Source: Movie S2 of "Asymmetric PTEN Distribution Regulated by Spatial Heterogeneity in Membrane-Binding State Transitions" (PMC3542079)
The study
The authors image single molecules of PTEN, a PtdIns(3,4,5)P3 phosphatase, at the membrane of living Dictyostelium discoideum cells and analyse their trajectories to study how the protein interacts with the membrane.

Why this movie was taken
It shows the non-polarized condition, without a cAMP gradient. Wild-type Ax2 cells express PTEN-G129E, a mutant without substrate binding or phosphatase activity against PtdIns(3,4,5)P3, fused to HaloTag and labelled with the dye TMR. Cells lie under an agarose sheet on glass and are viewed by TIRF microscopy, which lights up fluorophores close to the glass. Bright spots on the dark background report labelled PTEN-G129E; the paper treats spots as single molecules. Single greyscale panel, 299 frames; the printed clock runs from 0 to 9 s, consistent with the 33 ms interval used in the analysis. Scale bar 5 µm. The cell outline is not marked, and whether all spots belong to one cell is unsure.

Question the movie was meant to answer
How do individual PTEN-G129E molecules behave over time at the membrane of a non-polarized cell, and where are they found?

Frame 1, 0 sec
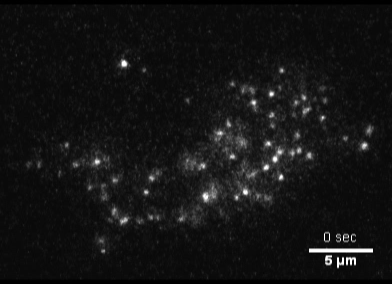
PTEN in Dictyostelium shuttles between the cytosol and the inner face of the plasma membrane, where it removes the 3-phosphate from PtdIns(3,4,5)P3 to make PtdIns(4,5)P2. Other work shows that an N-terminal PtdIns(4,5)P2-binding motif helps hold it there [PMC4161299], and that in migrating cells PTEN lies along the sides and rear while PtdIns(3,4,5)P3 builds up at the front [PMC6203803]. PTEN-G129E cannot bind or process that substrate, so this experiment asks how the rest of the protein engages the membrane: how long each molecule stays, how fast it diffuses, and whether it favours any region when no gradient is present.

At time zero, about 70 PTEN-G129E molecules are already on the basal membrane as separate spots, fairly evenly spread at 0.2 to 0.4 per square micrometre, with no pole of enrichment. A faint diffuse signal, brightest in the broad region, joins them into one continuous footprint about 27 µm long, so a single cell flattened by agarose is likely, though touching cells are not excluded. Compact spots are probably molecules moving little during the exposure; the hazy patches may be faster molecules, cytosolic signal or autofluorescence. The isolated bright spot away from the main group may be dye stuck to the glass. A single frame cannot reveal binding times or mobility.

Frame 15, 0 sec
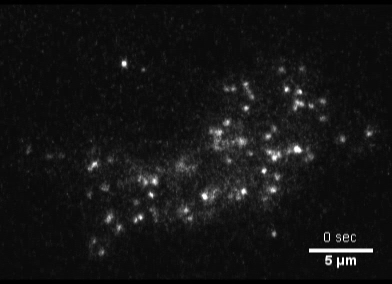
Over roughly half a second, individual PTEN-G129E molecules turn over at the basal membrane while their overall distribution hardly changes, as expected if arrivals roughly offset losses. One bright molecule in the upper part of the broad region disappears within about 0.2 s, and another, near the far right tip, is lost later. Either could have dissociated into the cytosol or its TMR could have bleached. Other spots stay within a few tenths of a micrometre throughout, so residence and mobility look uneven.

Two neighbouring spots in the broad region converge into one brighter spot. This may be simple overlap below the resolution limit and does not show dimerization.

A spot flashes on at full brightness below the lower margin, but more than 1 µm outside the cell's diffuse signal and without moving, so it is probably free dye or debris touching the glass and not a newly bound PTEN molecule.

The hazy patches largely keep their places, which argues against single fast molecules and favours cytosolic or organelle-associated signal, or autofluorescence. The isolated bright spot stays fixed, supporting stuck dye. No pole of enrichment emerges.

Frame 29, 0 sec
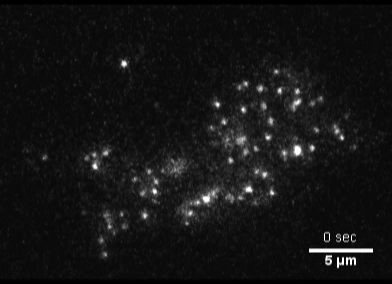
PTEN-G129E molecules keep exchanging and diffusing at the basal membrane over this roughly half second, and their individual fates differ widely. A tight group left of the central haze thins out over a few tenths of a second, through lateral diffusion, dissociation or bleaching, while a new molecule appears at the nearby upper-left margin and stays, probably recruited from the cytosol. By contrast, bright spots in the right half and along the lower margin hold their places throughout. This spread suggests a mix of short and long stays and of slow and faster diffusion, but only full trajectories can separate distinct binding states from chance. The flash outside the lower margin goes out almost at once, without moving, and says nothing about PTEN's binding time.

The right-hand bright spot now looks larger, perhaps because a neighbour overlaps it. Molecules still occupy both ends and the middle of the footprint, with local crowding along the lower margin but no stable pole.

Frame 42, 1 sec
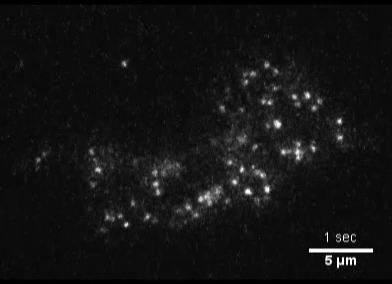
PTEN-G129E keeps turning over at the basal membrane without building a pole, and a crowded site on the right now comes apart. The largest bright spot there gains neighbours within about 0.1 s, then becomes a short row of separate, dimmer spots, which supports overlap of several nearby molecules rather than one unusually bright molecule. The bright spot on the lower margin also gives way to a granular group, so not every signal there was as stable as it had looked. Two spots nearby do hold their places.

At the lower-left end, the last spot fades within about 0.2 s, through dissociation or bleaching. New spots appear at the upper margin, and one brightens sharply in the broad region late on, either by recruitment or by molecules converging. The isolated spot dims for about 0.1 s without moving, as blinking or partial bleaching of stuck dye would do, a reminder that loss of light alone cannot measure unbinding.

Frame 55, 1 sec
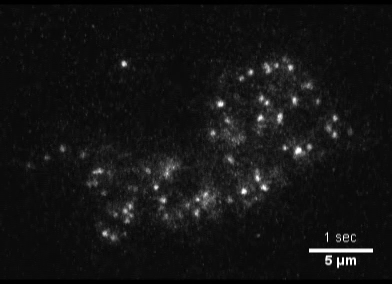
PTEN-G129E still exchanges and diffuses at the basal membrane over this roughly 0.4 s without building a single pole. In the upper lobe, the brightest signal gives way within about 0.2 s to two dimmer spots over 1 µm apart, probably overlapping molecules separating, though loss and new binding could look the same. On the right, the row of dim spots gathers again into one bright signal within about 0.1 s and stays bright, so crowding there is reversible. Chance overlap could explain it, as could a membrane patch that slows PTEN.

The cell itself is not still: the upper edge of its diffuse signal has moved outward by about 1 µm since the start. Molecules line this margin, where a newcomer appears and stays, so some may be occupying membrane newly brought close to the glass. They also spread along the thin left extension. Two bright spots near the lower margin drift little, while the granular group beside them dims, again suggesting unequal stays.

The isolated spot is bright again in place, as blinking or a slight focus change would allow.

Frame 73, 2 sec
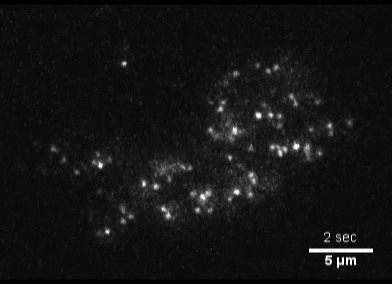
PTEN-G129E continues to redistribute locally over this 0.6 s without forming a dominant pole. On the right, the crowded signal separates into neighbouring spots, and from about 0.3 s further molecules appear on its inner side, leaving a row nearly 4 µm long. Recruitment from the cytosol or sideways diffusion could supply them. Repeated crowding here makes a locally favourable or slower membrane patch somewhat more plausible, though chance remains possible.

At the left edge of the upper lobe, molecules briefly line up as a short chain, which breaks up within about 0.2 s and leaves one bright spot beside the haze. The upper margin stays well populated, then thins in the last 0.2 s, so its enrichment was not stable either.

The isolated spot almost vanishes and returns in place while the cell's spots stay bright, favouring dye blinking over focus change. If TMR on PTEN-G129E blinks similarly, some stays would look falsely short.

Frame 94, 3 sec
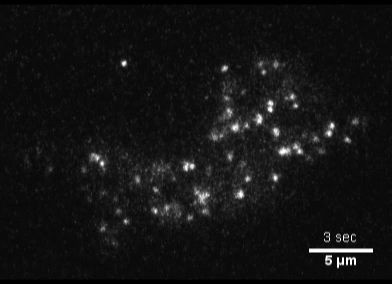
PTEN-G129E keeps turning over at the basal membrane, and this 0.6 s shows slow-looking and more mobile signals side by side. Next to the central haze, a spot brightens early and holds its place for over half a second before a neighbour joins it. A bright spot in the upper lobe is similarly steady, suggesting slowly diffusing, longer-bound molecules, although replacement at the same site would look alike. Nearby, a row of three spots reshapes into an arc and then a close pair, through sideways movement, exchange or both.

A molecule appears at the lower right margin in the last 0.2 s and stays, probably newly recruited, while the far left tip thins through unbinding, bleaching or diffusion. The right-hand patch spreads and re-forms as a tight row, still occupied after more than a second. That strengthens the case for a locally favourable or slower patch without proving it. No dominant pole forms.

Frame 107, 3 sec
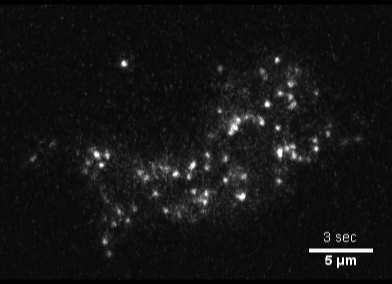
PTEN-G129E keeps exchanging at the basal membrane, but over this roughly 0.4 s some molecules become arranged along a curve. At the base of the upper lobe, a loose row blurs into a granular group, then resolves into a nearly continuous arc about 3 µm long that lasts at least 0.1 s. The molecules may be following a membrane fold or the edge of a region in close contact with the glass, though chance alignment of diffusing molecules could look similar. The right-hand patch also ends as a curved row, and is still occupied.

Near the lower margin, two newcomers beside the recently arrived molecule form a row of three that breaks up within about 0.2 s. That molecule then fades, so its stay was limited, with only a dim signal later near the same place. A bright neighbour holds its position throughout. The far right tip thins while the lower-left tip gains spots, so local occupancy shifts without producing a lasting pole.

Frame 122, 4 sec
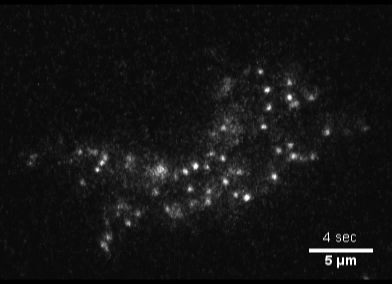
PTEN-G129E continues to turn over at the basal membrane over this half second, and the arc in the upper lobe proves short-lived. Its middle thins within about 0.1 s. The cluster at its inner end stays bright for another 0.2 to 0.3 s, then gives way to diffuse haze with few sharp spots. This weakens the idea of a lasting fold or contact edge holding molecules in line. Unbinding, bleaching or faster diffusion could explain the loss, as could local lifting of the membrane from the glass.

The central haze does the opposite and brightens by roughly half, while the median signal over the cell as a whole does not change. Labelled protein or an organelle there has probably come closer to the glass.

Other molecules look longer-lived: bright spots along the lower right margin stay trackable with small shifts, and in the outer part of the upper lobe several molecules form a loose column that lasts to the end. The right-hand patch thins to a few spots, so its crowding is reversible, though it remains occupied. The isolated spot vanishes in place; blinking or bleaching is possible. No pole forms.

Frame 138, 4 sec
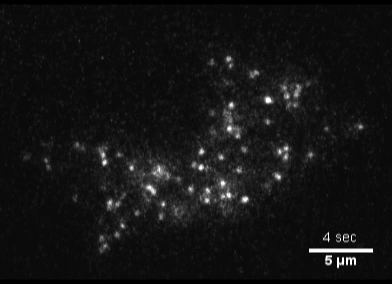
PTEN-G129E keeps exchanging and diffusing at the basal membrane over this roughly half second, and the inner part of the upper lobe regains distinct molecules. The haze there first tightens, then by about 0.4 s resolves into two bright spots nearly 2 µm apart that last to the end, so the membrane is again, or still, close enough to the glass to detect binding. Earlier loss there need not mean lasting detachment.

In the last 0.1 to 0.2 s molecules also appear at the inner corner of the upper margin, where the faint diffuse signal now reaches about 1 µm farther out than half a second before. The cell is probably starting to extend there, so PTEN-G129E is binding membrane newly within TIRF range.

The loose column proves temporary: two of its molecules converge into one bright spot, as overlapping diffusing molecules could without binding each other, while the lower one dims. Beside them, a tight group spreads into a ring of dimmer spots.

The bright molecule on the lower right margin stays trackable with little movement, consistent with slow diffusion and a long stay. The right-hand patch regroups and remains occupied, and no pole forms.

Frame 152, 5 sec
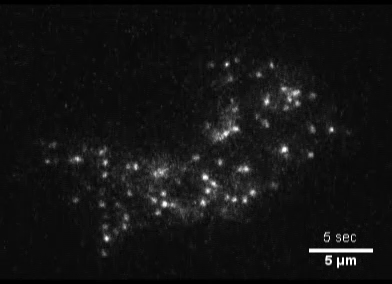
PTEN-G129E keeps turning over at the basal membrane over this half second, and more of the molecules now sit in lines. At the base of the upper lobe's haze, a close pair stays bright throughout and by the end extends into a slanted row about 2 µm long, through recruitment or sideways diffusion. Along the lower margin, three and then four spots line up, and a short chain forms below the central haze before dimming. With a loose column at the left, this makes the cell's contact edges or membrane folds plausible sites of alignment, although chance is not excluded.

Individual stays remain unequal. Two bright molecules right of the central haze and another on the lower right margin disappear within about 0.2 s, by unbinding or bleaching. The brightest upper-lobe spot swells, then dims, as if a neighbour briefly overlapped it. A three-spot group on the right reduces to one signal, which later brightens. The upper-right crowd stays occupied, and no dominant pole forms.

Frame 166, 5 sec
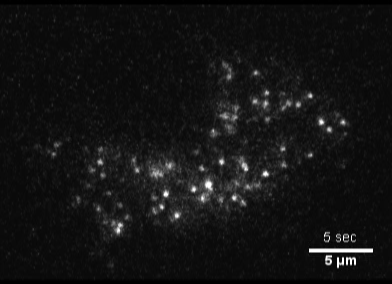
PTEN-G129E molecules keep rearranging at the basal membrane over this half second, and most of the lines seen just before dissolve. The slanted row in the upper lobe gives way to haze within about 0.2 s, and the lower-margin line breaks up and only partly re-forms, so these alignments look too brief for a lasting fold or contact edge to be holding molecules in place.

Right of the central haze, several molecules first form a curved chain, then within about 0.3 s gather into the brightest signal in the field, which persists to the end, somewhat dimmer. Lateral diffusion into overlap or a slower membrane patch could explain this; it does not show PTEN clustering. The reverse happens farther right, where one bright signal elongates and splits into two dimmer spots over 1 µm apart, probably overlapping molecules separating.

Between these sites, a newcomer brightens and holds its place for about 0.4 s, suggesting recruitment followed by slow diffusion. The far right tip gains bright spots while the far left tip thins, still without a dominant pole.

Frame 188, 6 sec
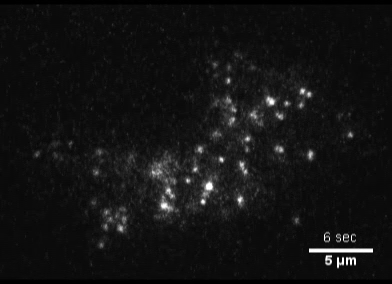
PTEN-G129E keeps exchanging at the basal membrane over this roughly 0.7 s, and the gain of bright spots at the far right tip proves brief. Two of its three bright molecules are gone within about 0.1 s, by unbinding, bleaching or diffusion.

The brightest signal, right of the central haze, holds its place throughout, at times elongating as if molecules overlap there. Its persistence supports slow diffusion or a locally slower patch, although replacement at the same site could look alike. Farther right, a molecule stays nearly fixed for about half a second, dims and is lost, while another appears abruptly on the lower margin and stays to the end, probably newly recruited.

In the upper lobe, a row blurs into a granular ring, then resolves into fewer, brighter spots. The lower-left cluster spreads into several dimmer ones. Crowding therefore remains local and reversible, with no dominant pole.

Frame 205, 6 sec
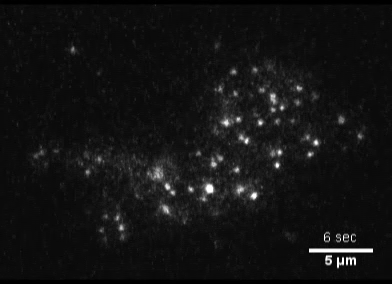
PTEN-G129E keeps exchanging and diffusing at the basal membrane over this half second or so, and its molecules end up more evenly spread through the upper lobe. One bright signal there breaks within about 0.1 s into a tight group of dimmer spots, which then loosens, as expected if overlapping molecules drift apart. Farther down on the right, a merged signal resolves into a pair, and a third molecule appears beside it at the end. New spots also dot the upper margin late on, probably by recruitment.

The brightest signal, right of the central haze, has now held its place for more than a second while its neighbours change. That strengthens the case for very slow diffusion or a locally slower patch, though overlap or replacement remains possible.

At the far right tip, one molecule is lost within about 0.1 s, and a newcomer nearby stays for roughly 0.3 s. The lower-left cluster thins. No dominant pole forms.

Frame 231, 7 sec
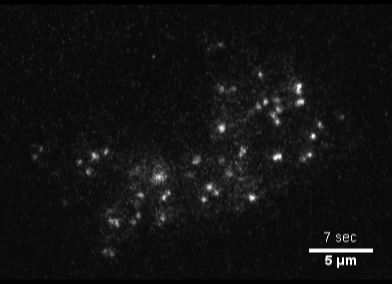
PTEN-G129E keeps turning over at the basal membrane over this 0.8 s or so, and the longest-lasting bright signal finally comes apart. Right of the central haze, it elongates after about 0.3 s, becomes a short row, then ends as three dimmer, separate spots. Overlapping molecules diffusing apart explain this best, so its long stay should not be read as one nearly immobile molecule, though a locally slower patch remains possible.

The cell is meanwhile extending a narrow protrusion from the inner corner of the upper lobe, now reaching about 1.5 µm beyond the upper margin. A few PTEN-G129E molecules light it up within the first 0.2 s and then dim, but a faint signal remains to the end, so molecules can bind there and the membrane stays near the glass.

The inner upper lobe thins as a brief horizontal row dissolves within about 0.2 s, while molecules gather along its right margin, by recruitment or sideways diffusion. A close pair lower on the right keeps nearly the same position, consistent with slower diffusion. The far right tip loses its bright spots as the diffuse edge there draws back, probably retraction or lifting, and a dim group appears below the lower-left cluster. No dominant pole forms.

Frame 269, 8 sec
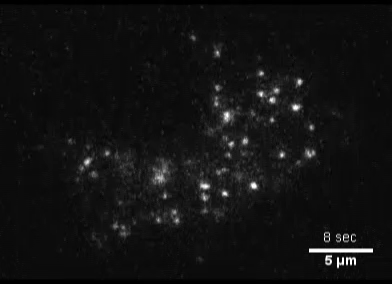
PTEN-G129E keeps exchanging and diffusing at the basal membrane over these roughly 1.3 s, and one molecule gives a good view of a long stay. The bright spot on the lower right margin remains trackable throughout while shifting about 1 µm inward. That displacement fits slow lateral diffusion and argues against dye fixed to the glass, though slight cell movement or replacement nearby could contribute. The close pair above it loses one signal within about 0.2 s, by unbinding, bleaching or overlap, while a single spot stays near the same place.

In the inner upper lobe, the bright spot gives way to haze, separate molecules appear, and haze returns before a bright spot re-forms. Mobile molecules or cytosolic signal could produce this alternation, as could changing membrane height.

The protrusion beyond the upper margin lasts, its tip reaches about half a micrometre farther, and it ends carrying brighter molecules, so PTEN-G129E is not excluded from this extending membrane. The far left tip thins, and no dominant pole forms.

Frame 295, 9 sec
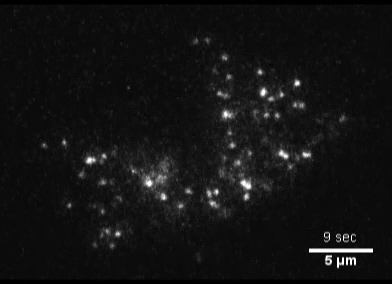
PTEN-G129E keeps exchanging and diffusing at the basal membrane over this final second, with short and long visible stays still side by side. The bright molecule on the lower right margin remains trackable, drifting roughly another 0.5 µm inward and gaining a close neighbour after about 0.6 s, which supports slow diffusion of a bound molecule. Two spots farther right also persist, one ending as a close pair. By contrast, the brightest signal right of the central haze splits within about 0.2 s and then becomes a group of dimmer spots, probably overlapping molecules separating.

In the inner upper lobe, a bright spot again gives way to haze before one re-forms at its edge and brightens. A molecule also brightens beside the central haze late on, by recruitment or sideways diffusion. In the protrusion, molecules dim and new ones appear toward its tip, but some signal is always present, so exchange there looks more likely than repeated loss of contact with the glass.

The far left tip regains molecules, so its thinning was reversible. Across 9 s, no lasting pole of enrichment forms, as expected without a gradient; full trajectories are needed to separate unbinding from bleaching and blinking.

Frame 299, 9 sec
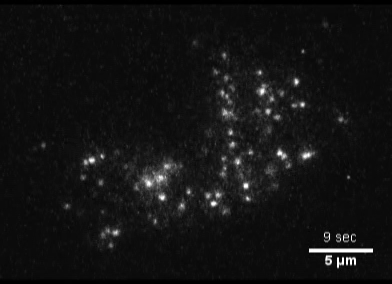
PTEN-G129E molecules mostly stay put over this last 0.13 s or so, which shows how slowly many bound molecules move between frames: most bright spots shift by no more than a few tenths of a micrometre. The changes are local. The elongated bright signal on the lower right margin shrinks to one compact spot within about 0.1 s, as if one of two overlapping molecules unbound, bleached or blinked, although the two could also have moved closer together. Just below and left of it, an elongated signal tightens and brightens. At the inner edge of the upper lobe, a bright signal breaks into a dimmer granular group, probably by loss or separation of molecules.

In the central haze, extra spots become distinct, by recruitment or diffusion, while the far left tip loses one of its two molecules. Molecules still line the upper lobe's inner edge for several micrometres, possibly following the cell's contact edge. A sharp spot appears beyond the right side and stays fixed, probably dye on the glass. No dominant pole forms.

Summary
PTEN cycles between the cytosol and the inner face of the plasma membrane, where the normal enzyme dephosphorylates PtdIns(3,4,5)P3. PTEN-G129E cannot bind or process that substrate, so its binding here must depend on other contacts. Other work points to an N-terminal PtdIns(4,5)P2-binding motif and a positively charged helix in the C2 domain [PMC4161299].

About 75 detectable spots per frame at the start and about 60 from 7 s on occupy one continuous footprint, appearing, shifting and vanishing. Recruitment therefore offsets most, but not all, of the losses to unbinding, bleaching and slight shrinkage of the contact area. In rough automatic tracks, about 40% of visible stays lasted 0.2 s or less and 14% exceeded 1 s. One molecule at the lower right margin stayed trackable for about 2 s from about 7.7 s.

Crowding was local and reversible. A right-hand patch gathered and dispersed from 1 to 4 s, and the brightest signal, in place from 5 s, split into three dimmer spots after 7 s. The cell also changed shape: its upper edge advanced about 1 µm by 2 s and then withdrew, a protrusion grew from the inner corner of the upper lobe from about 4 s and lasted, and the right tip drew back by about 2 µm.

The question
PTEN-G129E molecules bind transiently, move laterally and stay for unequal times across the visible basal membrane. They occupy both ends, the middle and the protrusion, with temporary local crowding but no lasting pole of enrichment, as expected without a gradient. The pointed right tip was usually the sparsest part. In the paper's other movie, of a cell moving toward cAMP, the front tip was also sparse, so taper alone may lower density at a tip and this comparison does not show polarity here.

Tracked molecules spread at roughly 0.06 µm²/s on average, a rough value that mixes slow and fast molecules. Later work with the same mutant found three diffusion states, about 0.01 to 0.03, 0.06 to 0.08 and 0.7 µm²/s, and bleaching far slower than the fastest unbinding [PMC6203803]. If illumination was similar here, most losses within 0.2 s are unbinding. The movie answers the question partly: overlap, bleaching and blinking prevent eye-measured residence times or counts of binding states, and only membrane near the glass is seen. Full trajectories are needed.

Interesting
First, from 1 to 4 s the right-hand patch held about twice the cell's average spot density, and molecules there moved somewhat less than elsewhere. Lipid composition or cortical actin could favour or slow PTEN locally, but the patch was picked after the fact and crowding shortens apparent steps, so confidence is low. Mapping diffusion from many tracks, with a PtdIns(4,5)P2 or actin marker and randomized controls, would test this.

Second, PTEN-G129E occupies the new protrusion, while normal PTEN is kept from leading edges [PMC6203803]. Whether this protrusion contains PtdIns(3,4,5)P3 is unknown. Molecules lined cell margins at 1 and 9 s, yet over the whole movie their density was no higher near the edge than inside, so lasting edge preference is unlikely. Imaging a PtdIns(3,4,5)P3 reporter and a uniform membrane dye beside PTEN would separate these.

Third, the central haze drifted about 2 µm toward the left end in the first few seconds, faded near 3 s, then returned more than twice as bright by 4 s and stayed nearly fixed. It might be an organelle or dense cytosol approaching the glass, or autofluorescence; whether it is one structure throughout is unsure. Unlabelled cells, TMR-labelled HaloTag alone and organelle markers would distinguish them.

